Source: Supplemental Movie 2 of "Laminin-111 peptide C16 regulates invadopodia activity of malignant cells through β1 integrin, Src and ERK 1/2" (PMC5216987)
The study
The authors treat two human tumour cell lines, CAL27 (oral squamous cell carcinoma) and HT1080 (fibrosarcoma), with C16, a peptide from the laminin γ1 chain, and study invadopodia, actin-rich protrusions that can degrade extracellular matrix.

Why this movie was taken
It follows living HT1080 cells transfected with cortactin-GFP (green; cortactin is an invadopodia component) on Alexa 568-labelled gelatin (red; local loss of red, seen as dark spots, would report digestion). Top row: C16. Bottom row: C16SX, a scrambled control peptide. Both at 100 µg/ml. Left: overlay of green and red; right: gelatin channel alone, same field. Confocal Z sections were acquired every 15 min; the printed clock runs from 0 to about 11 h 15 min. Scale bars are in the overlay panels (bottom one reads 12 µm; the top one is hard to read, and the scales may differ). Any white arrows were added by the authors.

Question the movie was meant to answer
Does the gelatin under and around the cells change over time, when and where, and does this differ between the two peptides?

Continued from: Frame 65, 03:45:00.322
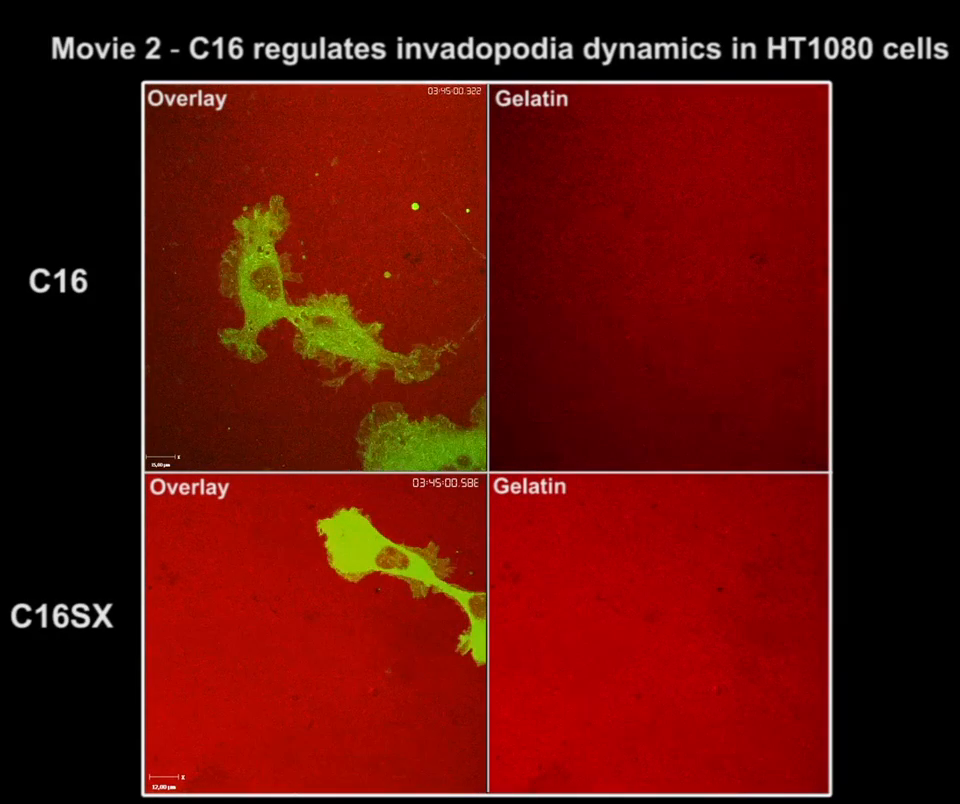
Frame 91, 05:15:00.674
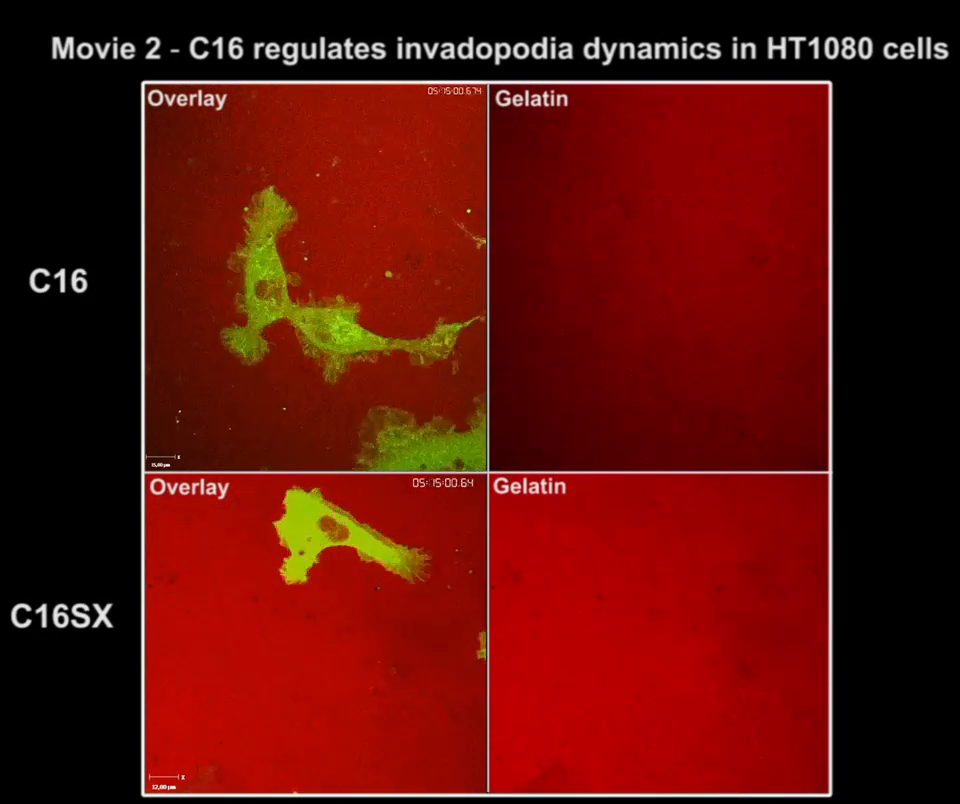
The C16SX pair finishes separating and the near cell becomes clearly migratory. Its strand still holds at 4:15 and has parted by 4:30. The far cell then recedes past the field edge, while the near cell crawls the opposite way, its nucleus travelling about 25 µm in all while nearby debris stays put. A broad leading edge ahead and a tapering, fibrous tail fit Arp2/3-driven protrusion coupled to rear contraction. The parting supports late separation of daughters, though two touching cells could also draw out a strand. Small cortactin-free spots near its front are probably vacuoles.

The C16 daughters stay joined at their neck with little nuclear displacement. The lower one instead stretches its distal lamella into a narrow stalk with a ruffled end and a thin process reaching toward the field edge, so it elongates without its body following.

The gelatin vacated by the C16SX cell looks intact, and no holes match the bright cortactin patches in the C16 cells. One migrating cell does not establish a peptide effect.

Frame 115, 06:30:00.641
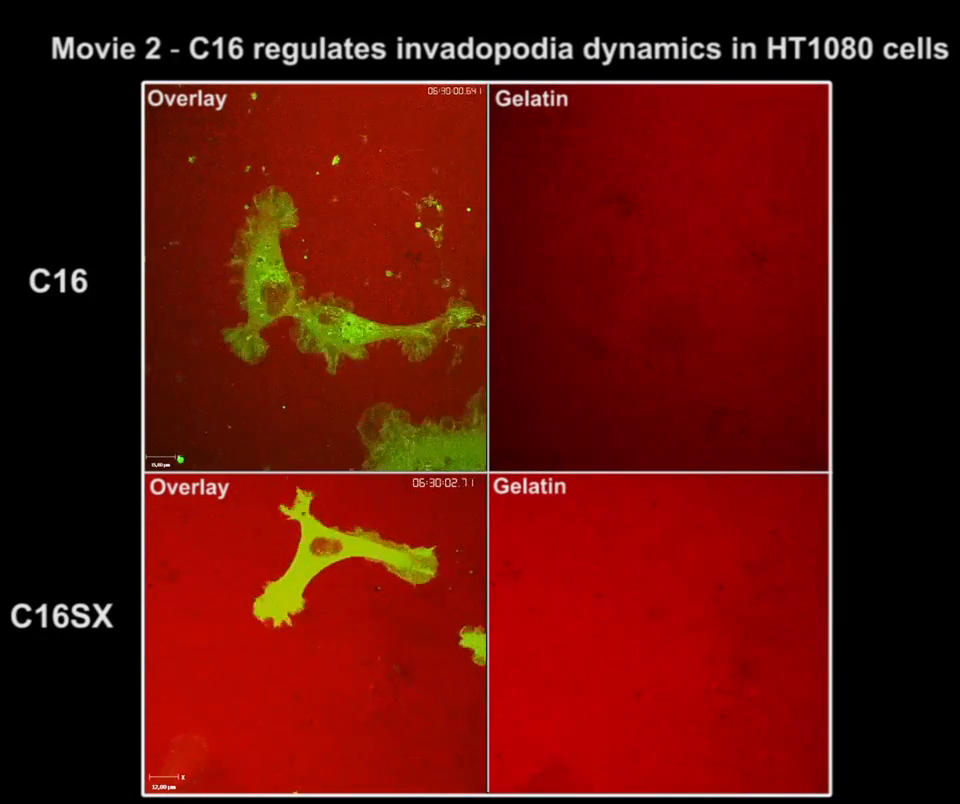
The C16SX cell loses its single front and becomes tripolar, so the directed crawling I called clearly migratory was short-lived. Its broad leading edge splits: one lobe lengthens away from the nucleus while the other thins into a branched process, and the former tail re-forms a ruffled fan by 5:45. Its nucleus moves less than 10 µm, as expected if protrusions pulling different ways stall it.

The C16 daughters thin their neck by 5:45 but still touch. The upper one's nucleus shifts slightly toward its sister, whose stalk stays stretched. Cortactin-positive scraps accumulate near the field edge, probably shed or retracted membrane from the branched structure.

The C16 gelatin now gives its first candidate losses. A broad patch dims under the sister's body from about 5:45, followed by sharper dimming under the upper daughter's distal ruffle and fainter patches under its nearer fan and the neighbour's lamella. The sister's body had covered its spot for some three hours without dimming it, so local proteolysis fits better than simple shading, although focus still varies. The C16SX gelatin shows no loss beneath its bright cell, but two small dim spots emerge in matrix no bright cell covers, near where the dim cell lay.

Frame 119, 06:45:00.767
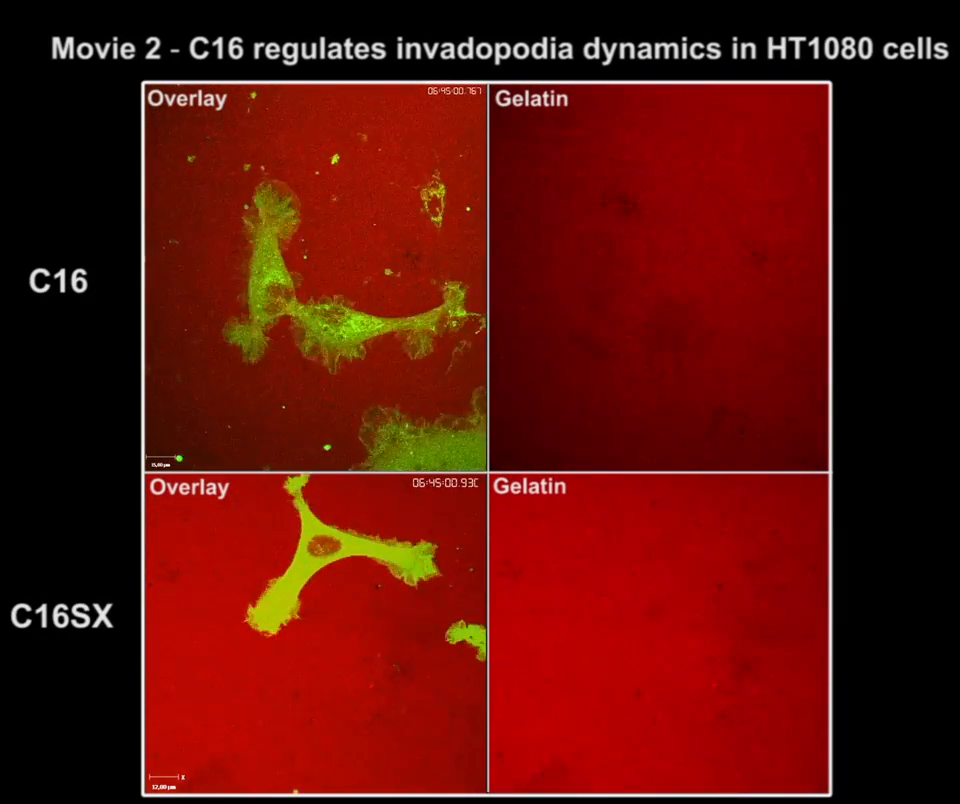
The C16SX cell stays locked in a tug-of-war: two of its three arms extend roughly 4–6 µm in opposing directions, one now reaching the field edge, while the third frays at its tip and the nucleus barely moves. Arp2/3-driven growth at each end, balanced by tension through the body, would explain stretching without travel. Another cell, possibly the departed sister, pushes a lobe in from the field edge.

The upper C16 daughter loses its flank ruffles and narrows, while both its ends fan into rounded, cortactin-rich lamellae; the neck to its sister still holds. The sister's stalk tip becomes a blunt ruffle.

The C16 candidate losses persist and are strongest under the sister's body, now about 10% below the surrounding gelatin, and under the upper daughter's distal ruffle. Her other fan and the neighbour's lamella show fainter loss. That strengthens the case for proteolysis, but shallow, diffuse edges leave some optical contribution possible. The C16SX gelatin shows no cell-matched loss; its two small dim spots away from the bright cells persist.

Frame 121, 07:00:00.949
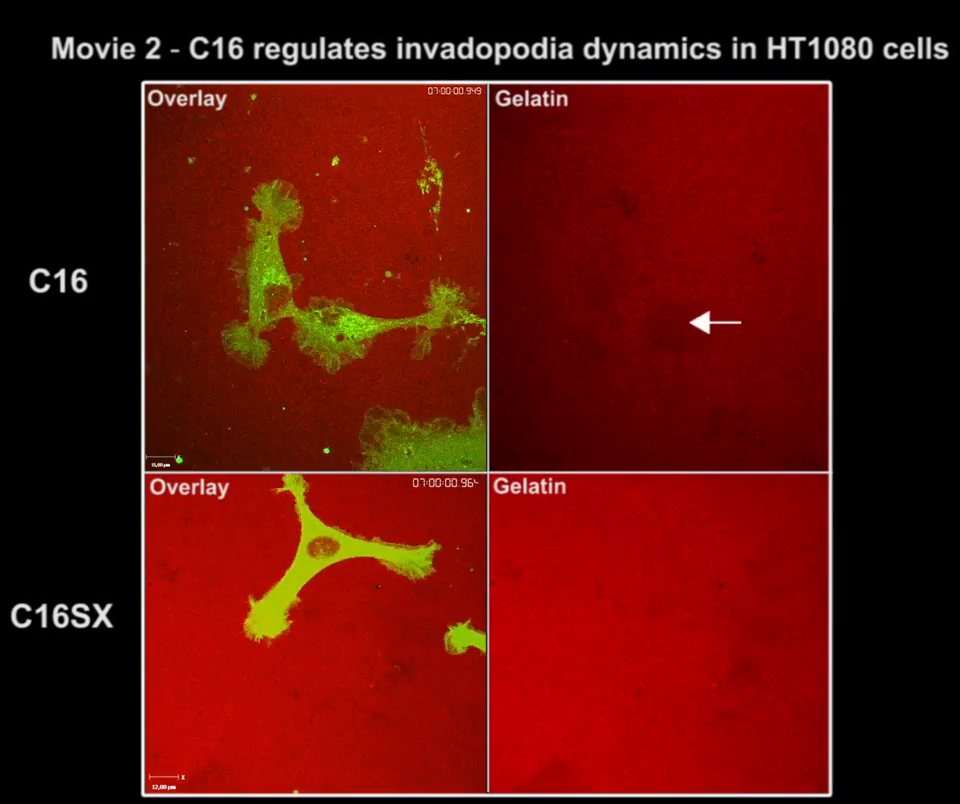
The C16 sister now concentrates cortactin in the part of its body nearest the stalk, and the authors' new arrow points to gelatin under this region. The dimming there is broad and shallow, not a set of sharp holes, and is little stronger than 15 minutes ago. Early invadopodial proteolysis is plausible, but shading by the thick cell body would look similar, so persistence after the cell moves off is the better test. The loss under the upper daughter's distal ruffle persists without clearly growing.

The sister's stalk thins while its tip spreads into a wider ruffle, and a side ruffle shrinks, as if Arp2/3-driven protrusion were being concentrated at the end. A round cortactin-free spot in its body is probably a vacuole. The sisters' neck still holds.

The C16SX cell stays tripolar with its nucleus fixed: one arm narrows while another splays its tip. Its gelatin shows no new cell-matched loss.

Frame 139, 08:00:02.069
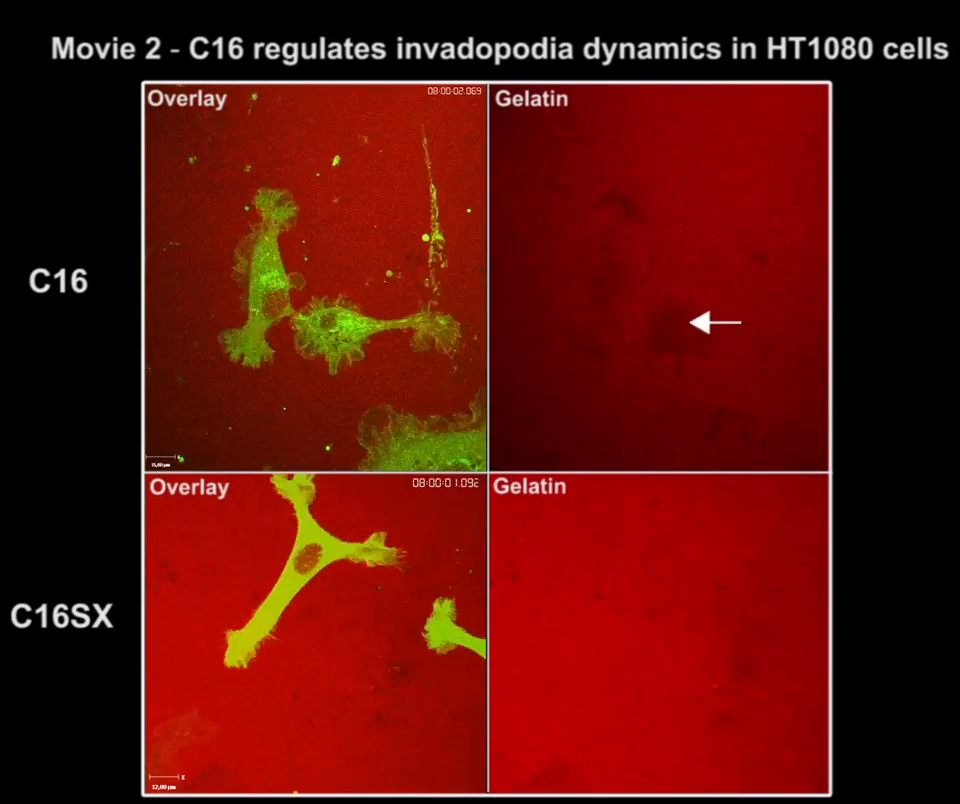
The C16 sister is now probably digesting the gelatin beneath it: the dimming at the authors' arrow deepens gradually, to about 15% below the surroundings, into a patch with short extensions matching its cortactin-rich, spiky body. Neighbouring matrix does not darken equally, so invadopodial proteolysis is more likely than general fading. Simple shading is also less likely, because cortactin over the patch stays steady as the gelatin dims; no sharp puncta resolve. The upper daughter's body now begins a broad loss of its own, while those under her distal ruffle and the neighbour's lamella persist.

The sister withdraws its stalk from the field edge by about 10 µm, then refans the tip, while the neck holds. The structure I called shed scraps lengthens into a fine filament, so at least part is probably a living or tethered extension.

The C16SX cell breaks its stalemate: one arm lengthens by about 15 µm as another shortens by a similar amount, and the nucleus moves several micrometres and aligns with the long axis. Protrusion coupled to release and contraction would explain this. The vacated gelatin looks intact, but the two dim spots away from the bright cells have deepened to about 10%, so this layer is not wholly unchanged.

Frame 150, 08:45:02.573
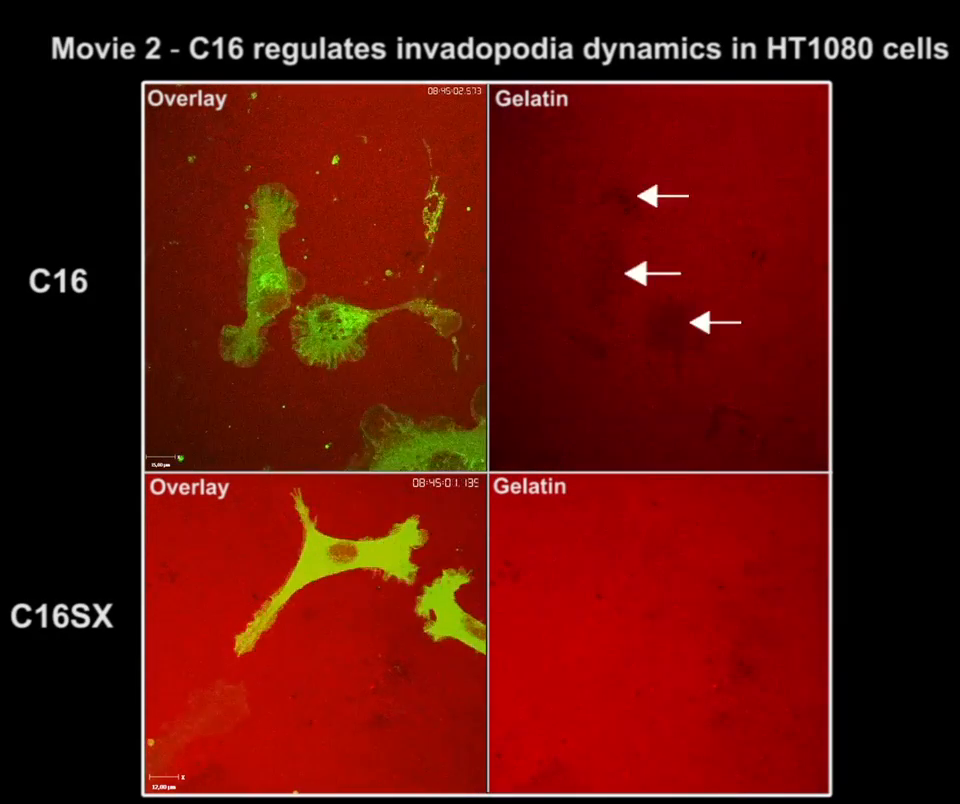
The C16 cells probably keep digesting the gelatin beneath them. The sister's patch deepens slightly and gains fine dark streaks toward its ruffled margin, and a compact loss is clearer under the upper daughter's nearer fan. The authors' new arrows also mark her distal ruffle and body, though the body dimming is so broad that some shading remains possible. These losses match separate cell regions, which favours local invadopodial proteolysis over general fading.

The sister rounds her body into a pleated fan with more cortactin-free spots, probably vacuoles, while her stalk thins and bends. The daughters' neck narrows beyond clear detection at 8:45, leaving an apparent gap of only 2–3 µm, so it has either parted or become too thin to see.

The C16SX cell repolarises. One short arm becomes a broad, ruffled front while the other two thin, and once the arm at the field edge withdraws, the nucleus moves about 8 µm in the last 15 minutes, turning toward the new front. Release of a rear adhesion would explain this. Another cell, possibly its sister, advances toward it. The vacated gelatin stays intact.

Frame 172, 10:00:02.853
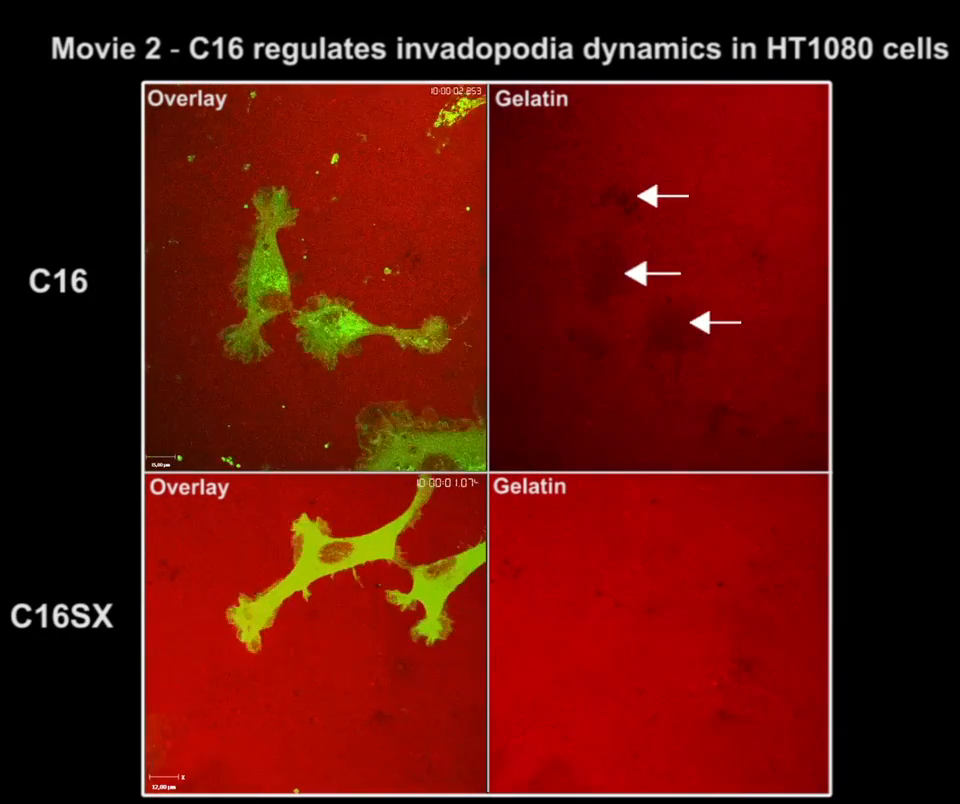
The C16SX cell abandons the front it had just built: as the neighbouring cell reaches it between 9:00 and 9:15, a long arm swings toward the field edge, the flank in contact turns concave, and its nucleus advances a few micrometres, then drifts back. Contact-induced repolarisation could explain this, though the arm may have begun independently. By 10:00 the shortened side arm re-fans, so opposing protrusions again cancel travel. A dim cell farther away retreats out of the field, also leaving apparently intact gelatin.

The C16 sister narrows her pleated body while her stalk tip rounds into a ruffle. Her contact with the upper daughter flickers: a thin bridge shows from 9:00 to 9:30, fades at 9:45 and is faintly back at 10:00, as if ruffles keep re-touching or a very thin strand remains. The filamentous structure contracts and moves to the field edge, probably as a living cell.

The C16 losses do not just persist. The upper daughter's body loses the most ground, its gelatin falling well below the level at 8:45, and the patch under her distal ruffle looks more punctate, favouring invadopodial proteolysis. The neighbour's patch blurs, so focus still affects these readings.

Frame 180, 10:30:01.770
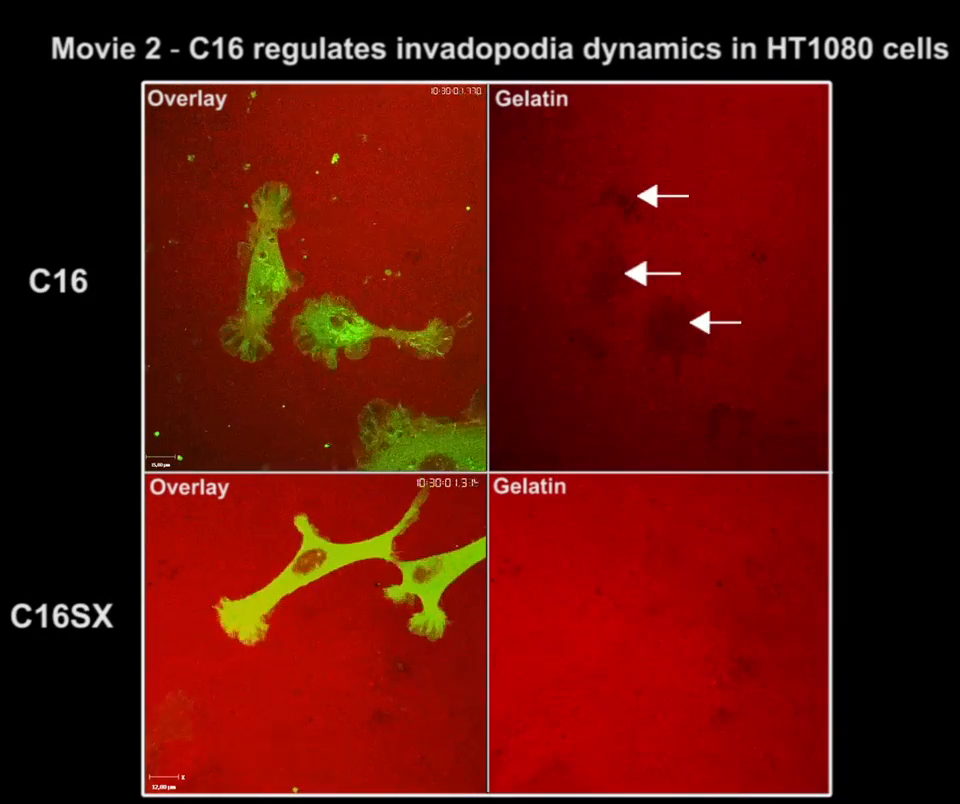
The C16 daughters now release each other: the thin bridge is gone by 10:15, and by 10:30 a gap of roughly 7 µm lies between them. Rear contraction probably broke the last attachment. Each then rebuilds its freed margin as a rounded, pleated ruffle, probably through Arp2/3-driven protrusion, but neither body travels far. The filamentous cell leaves the field.

The C16SX cell commits more clearly to moving away from its neighbour. Its distal arm spreads into a broader fan, the side arm shrinks to a thin process, and its nucleus moves about 10 µm toward the fan in two similar steps. Unequal pull after the side arm weakened would explain this, with contact repulsion possibly contributing. A dim cell also spreads back in from the field edge.

The C16 losses remain beneath the same cell regions; the sister's patch is slightly deeper, and the neighbour's becomes distinct again. Part of that sharpness is focus, since the cell-free patch sharpens too, but the old patch has not deepened relative to its surroundings over the hours as the losses beneath the cells have. The cells have not moved off, so digested matrix is still not seen uncovered. C16SX gelatin shows no new cell-matched loss.

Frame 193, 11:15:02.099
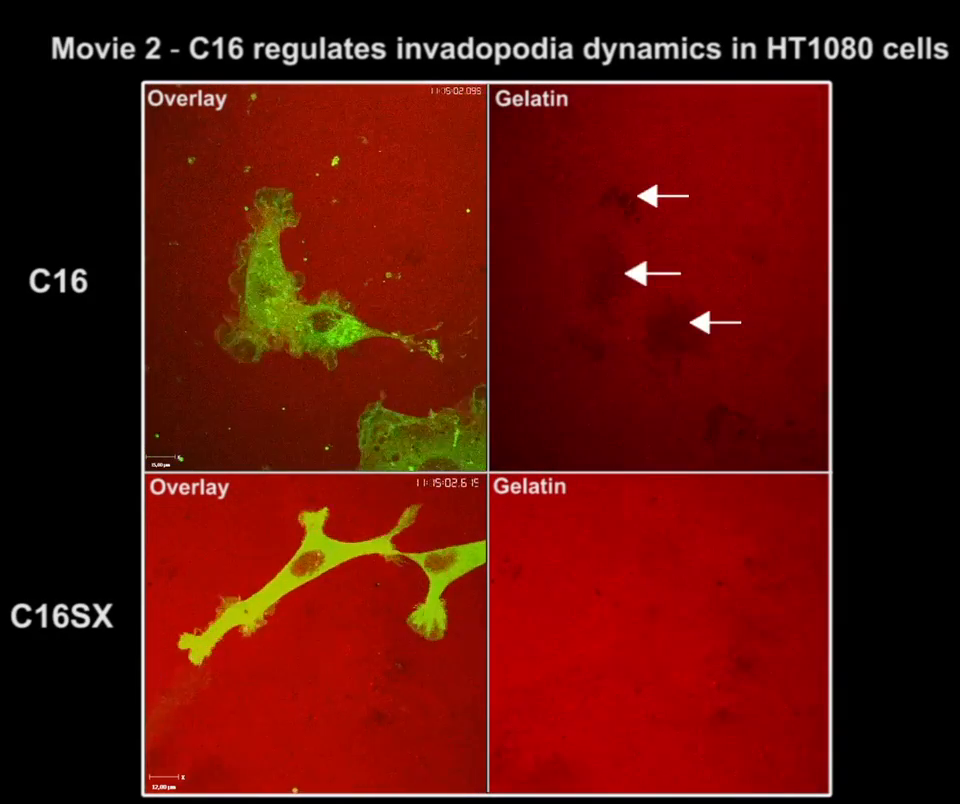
The C16 daughters come back together. Their gap narrows by 11:00 and closes by 11:15, as the upper one spreads her near flank and the sister's nucleus shifts roughly 8 µm toward her. The sister's stalk tip meanwhile collapses from a fan into thin fibres and cortactin-bright clumps, probably a retracting rear, so their separation was brief.

The C16SX cell extends its distal arm by about 15 µm, first losing the fan and then forming a narrow, side-ruffled tip. Its nucleus stays put and its side arm refans, so I was premature in calling it committed to travel; opposing adhesions probably still hold it. The neighbour withdraws its side ruffle, shifts several micrometres away and leaves a thin contact.

The C16 losses persist under the same cell regions, about 25% below the surroundings beneath the sister's body and most punctate beneath the upper daughter's distal ruffle, so local proteolysis is probable. C16SX shows no cell-matched loss, even where cells withdrew. Two small spots there, covered by no bright cell, have nevertheless lost about 15%, perhaps beneath unlabelled or dimly expressing cells. The contrast between labelled cells fits C16 promoting digestion, but it rests on one field each, unequal gelatin baselines and C16 patches still covered by cells.

